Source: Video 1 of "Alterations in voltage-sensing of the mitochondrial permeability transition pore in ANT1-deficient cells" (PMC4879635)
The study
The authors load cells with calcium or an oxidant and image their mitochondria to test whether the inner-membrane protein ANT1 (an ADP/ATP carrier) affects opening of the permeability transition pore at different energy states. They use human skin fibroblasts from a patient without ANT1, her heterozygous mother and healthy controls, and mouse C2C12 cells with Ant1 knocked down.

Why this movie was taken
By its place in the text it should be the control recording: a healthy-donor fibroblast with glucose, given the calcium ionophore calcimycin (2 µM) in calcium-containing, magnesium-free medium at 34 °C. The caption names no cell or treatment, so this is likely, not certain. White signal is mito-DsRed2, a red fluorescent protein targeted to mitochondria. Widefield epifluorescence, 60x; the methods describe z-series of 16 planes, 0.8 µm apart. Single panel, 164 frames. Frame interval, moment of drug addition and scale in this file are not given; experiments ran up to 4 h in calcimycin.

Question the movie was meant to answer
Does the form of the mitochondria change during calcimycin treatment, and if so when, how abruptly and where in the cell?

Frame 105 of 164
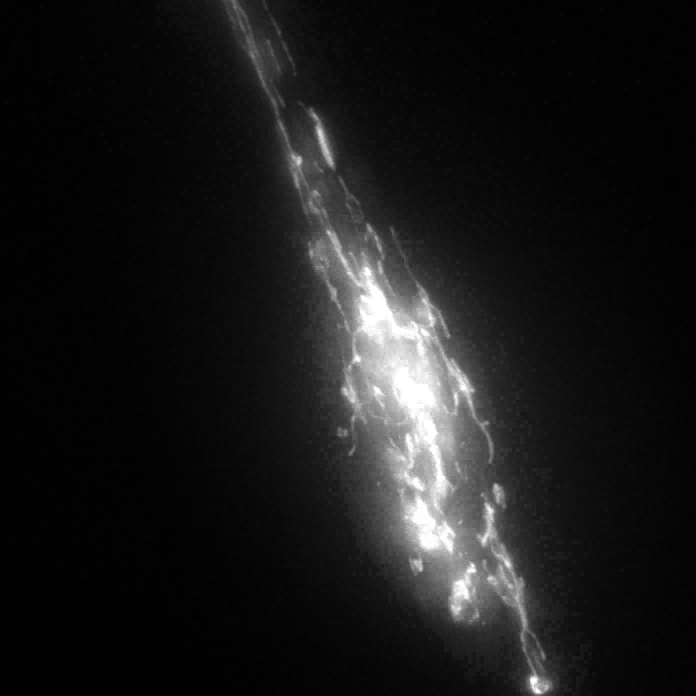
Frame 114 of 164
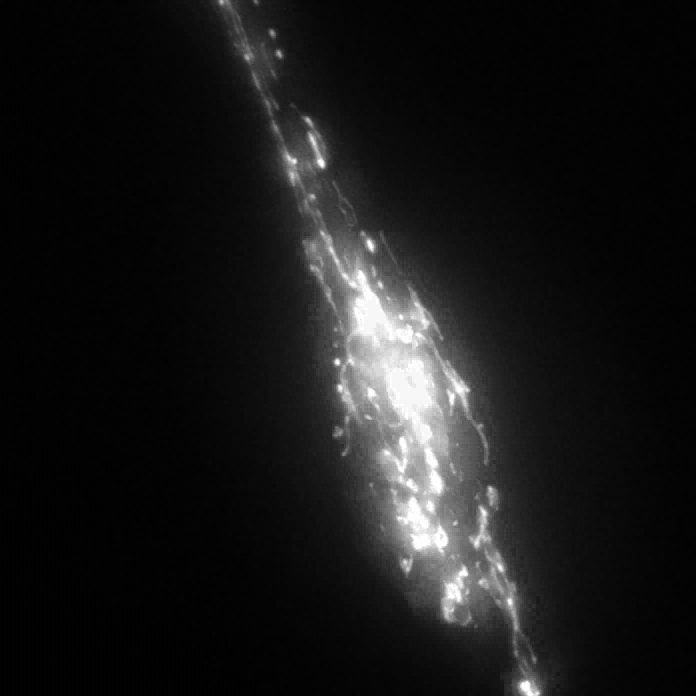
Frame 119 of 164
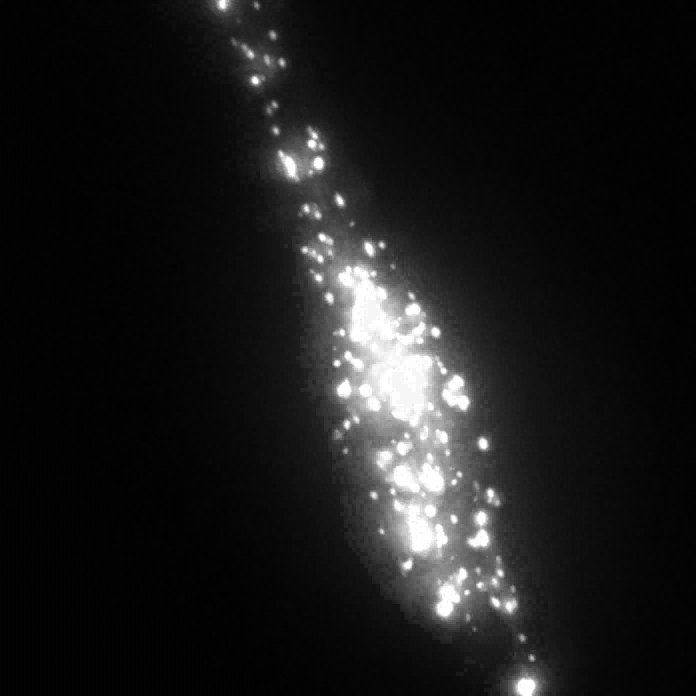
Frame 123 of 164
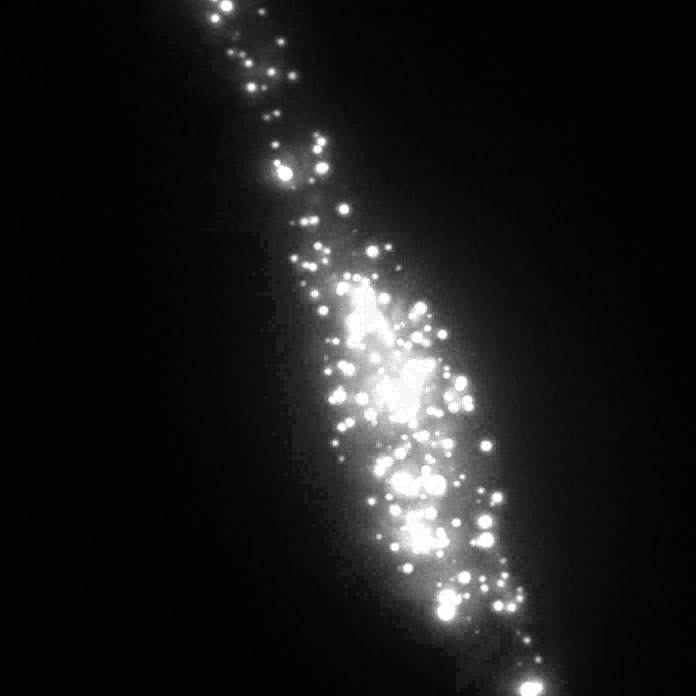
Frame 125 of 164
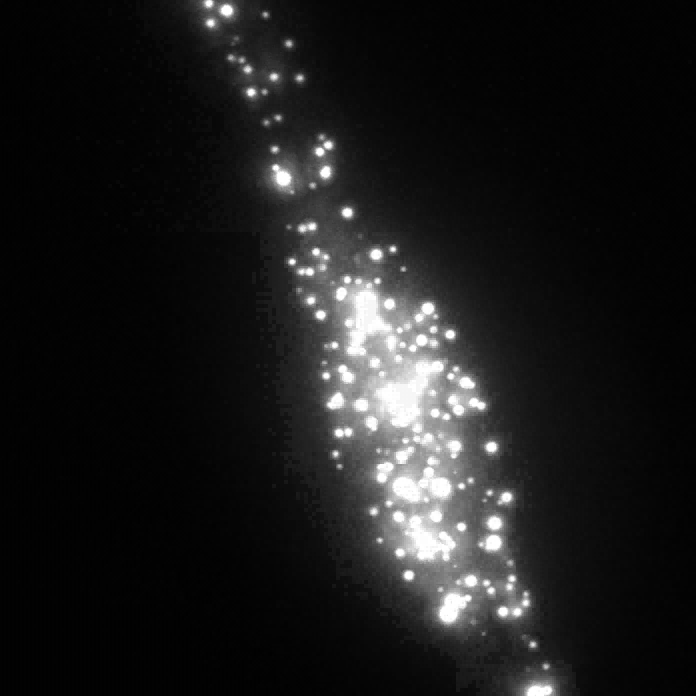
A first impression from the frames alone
Threads collapse along their length into beads, which can explain bead width without swelling. The outer stretch of the long flank tubule is replaced by a compact bead lying roughly midway between its former side spur and free tip, so both ends seem to be drawn in. The earlier notes found that the loop gathered into one large and one small bead with about the same total DsRed2 signal. Together this suggests loss of longitudinal tension or of microtubule and ER tethers, followed by surface-driven shortening (inference). 'Swollen' spheres scored in such assays could therefore be partly a shape change at nearly constant matrix volume.

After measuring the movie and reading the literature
Mitochondrial threads shorten into beads; swelling share unresolved
In a skin cell treated, most likely, with a calcium ionophore, two thread-like mitochondria followed one by one drew in lengthwise and became beads between two successive frames; for one thread the first bead needs no swelling, but both main beads then widened, so how much is rounding and how much is swelling remains open.

What could not be tested comes first: no movie labels microtubules, ER or the outer membrane, none has a pore inhibitor, and none is untreated. The proposed mechanism, lost tension or tethers, is therefore untested. Volumes below are modelled from blurred widths.

What is seen is clear. The flank thread is whole in frame 114 and in 115 is a bead at y = 445, between its spur (424) and tip (464). The loop is whole in 118 and in 119 is one large and one small bead. Neighbouring threads stay sharp and unchanged, so focus, splicing and display do not explain it. A single midpoint bead is the exception: 1 of 5 structures followed; the others gave two to about five.

Does rounding explain bead width without swelling? For the flank thread's first bead, yes: 0.8-1.3 times the thread volume. That is 1 of 3 parents. The upper thread fits (0.7-0.9) only if blur is 2.6 px or less. The loop is about 1.2 at the sharpest blur and above 5 at 3.0 px, and its signal doubles on collapse, against the reader's statement that total signal is about the same. Afterwards the short axis widened in 6 of 7 beads. Part of that is rounding, but the flank and loop beads (2 of 7) clearly enlarge, the flank to a modelled 4-7 times its thread. Clipping and unexplained brightening weaken these late values. So nearly constant volume throughout is unlikely in this cell; shortening followed by swelling is favoured at about 0.5, swelling from the start at 0.3.

In s3, 2 of 2 modelled threads give beads no larger than the thread and 4 of 4 tracked beads did not keep widening. One fitted signal rose 1.6x, against strict conservation. This is one cell. Beads also form in s4, s6 and s8, without thread-by-thread measurement.

In simulation, rounding one thread at constant volume lowers a generic thinness ratio by 24-31%, splitting into three by 11-15%, and a fourfold larger sphere by 42-47%. These are not the authors' filters, so this shows sensitivity to shape, not an error in their data. Onset times are unaffected.

The paper shows the thread-to-ball change and calls it swelling. The nearest paper opened names a calcium-induced shape transition in ionomycin-treated fibroblasts; a review separates beading from swelling. What remains new is small: bead-versus-parent estimates in this assay, undecided. Unclipped stacks with an outer-membrane label and cyclosporin A would settle it.

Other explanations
A. Swelling drives the rounding from the start (0.3, main cell). For: loop signal doubles and its first bead exceeds the thread unless blur is near 2.2 px; upper pair 2.4 times at blur 3.0; abrupt cell-wide onset; the authors' view. Against: flank first bead 0.8-1.3; 2 of 2 s3 parents at or below 1.
B. Shape change at constant volume throughout (0.15 main cell; 0.45 s3). For: flank at frame 115; s3. Against: flank and loop widen later; signal not conserved.
C. Fission into pieces. Contributes, 0.7: 4 of 5 main-movie structures gave more than one bead. Sole cause 0.05: flank ends were drawn in to one main bead.
D. Focus loss, splice or display artefact (0.02). Against: sharp unchanged neighbours in the same frames; asynchronous conversion; same end state in Fig. 1D. Clipping does distort later sums.
E. Brightening by merger, altered probe brightness or focus: not separable. Beads rose about 1.5-2.5x in most cases, but lower branch b stayed flat, so display gain alone does not explain it. Phototoxicity as a cause of bead formation was not tested.

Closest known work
Nearest opened: PMC6798875. Human fibroblasts given ionomycin fragment with lower aspect ratio; it describes Miro1-mediated, Drp1/Fis1-independent 'mitochondrial shape transition', citing Nemani 2018. Same: calcium-ionophore shape change as a class of its own. Different: ionomycin for 20 min, no bead-versus-thread volume, no thinness ratio.
PMC13627768 (opened): review saying beading, fragmentation and swelling must be separated and that morphology alone is insufficient. Same caution; differs in dealing with continuous, often reversible pearls.
PMC4879635 (source, opened): same cells; calls the change swelling.
PMC5973819 (Nemani 2018): not in the open collection, unread; a lead that may already separate shape change from swelling.
PMC11853634 and PMC5487341: abstract openings only; leads.
Original thinness-ratio method paper: not found.
Left as new: only thread-by-thread bead-versus-parent estimates in this assay, with an undecided outcome.

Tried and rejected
Geometric 16-plane blur model: predicts threads at least 5.5 px wide against 4.0 measured, so not used for sizing; in it, equal-mass, equal-volume thread and sphere differ by at most about 16% in core signal, so geometry alone does not give the 2x rises. Gaussian blur range used instead; results depend strongly on blur for thin threads. Signal conservation rejected for the loop and not met by the s3 short-thread fit. In s3 the box sums held to frame 134 (distal 15.7k to 15.8k), then fell to near zero by 138 as the bead left the box, while whole-frame mean fell from 45 to 35; not used after 134. One s3 bead fit was broader at frame 150 (5.9/7.7 px), after a jump in position. Midpoint collapse as a rule rejected: 1 of 5 main structures, and the s3 short thread ended nearer its upper end. Lower-branch box sums before conversion unusable. Stand-in thinness filters are not the authors': main-movie drop -0.26, s4 -0.30, s8 about -0.2, s6 about -0.1, s3 noisy (-0.2 to +0.05).

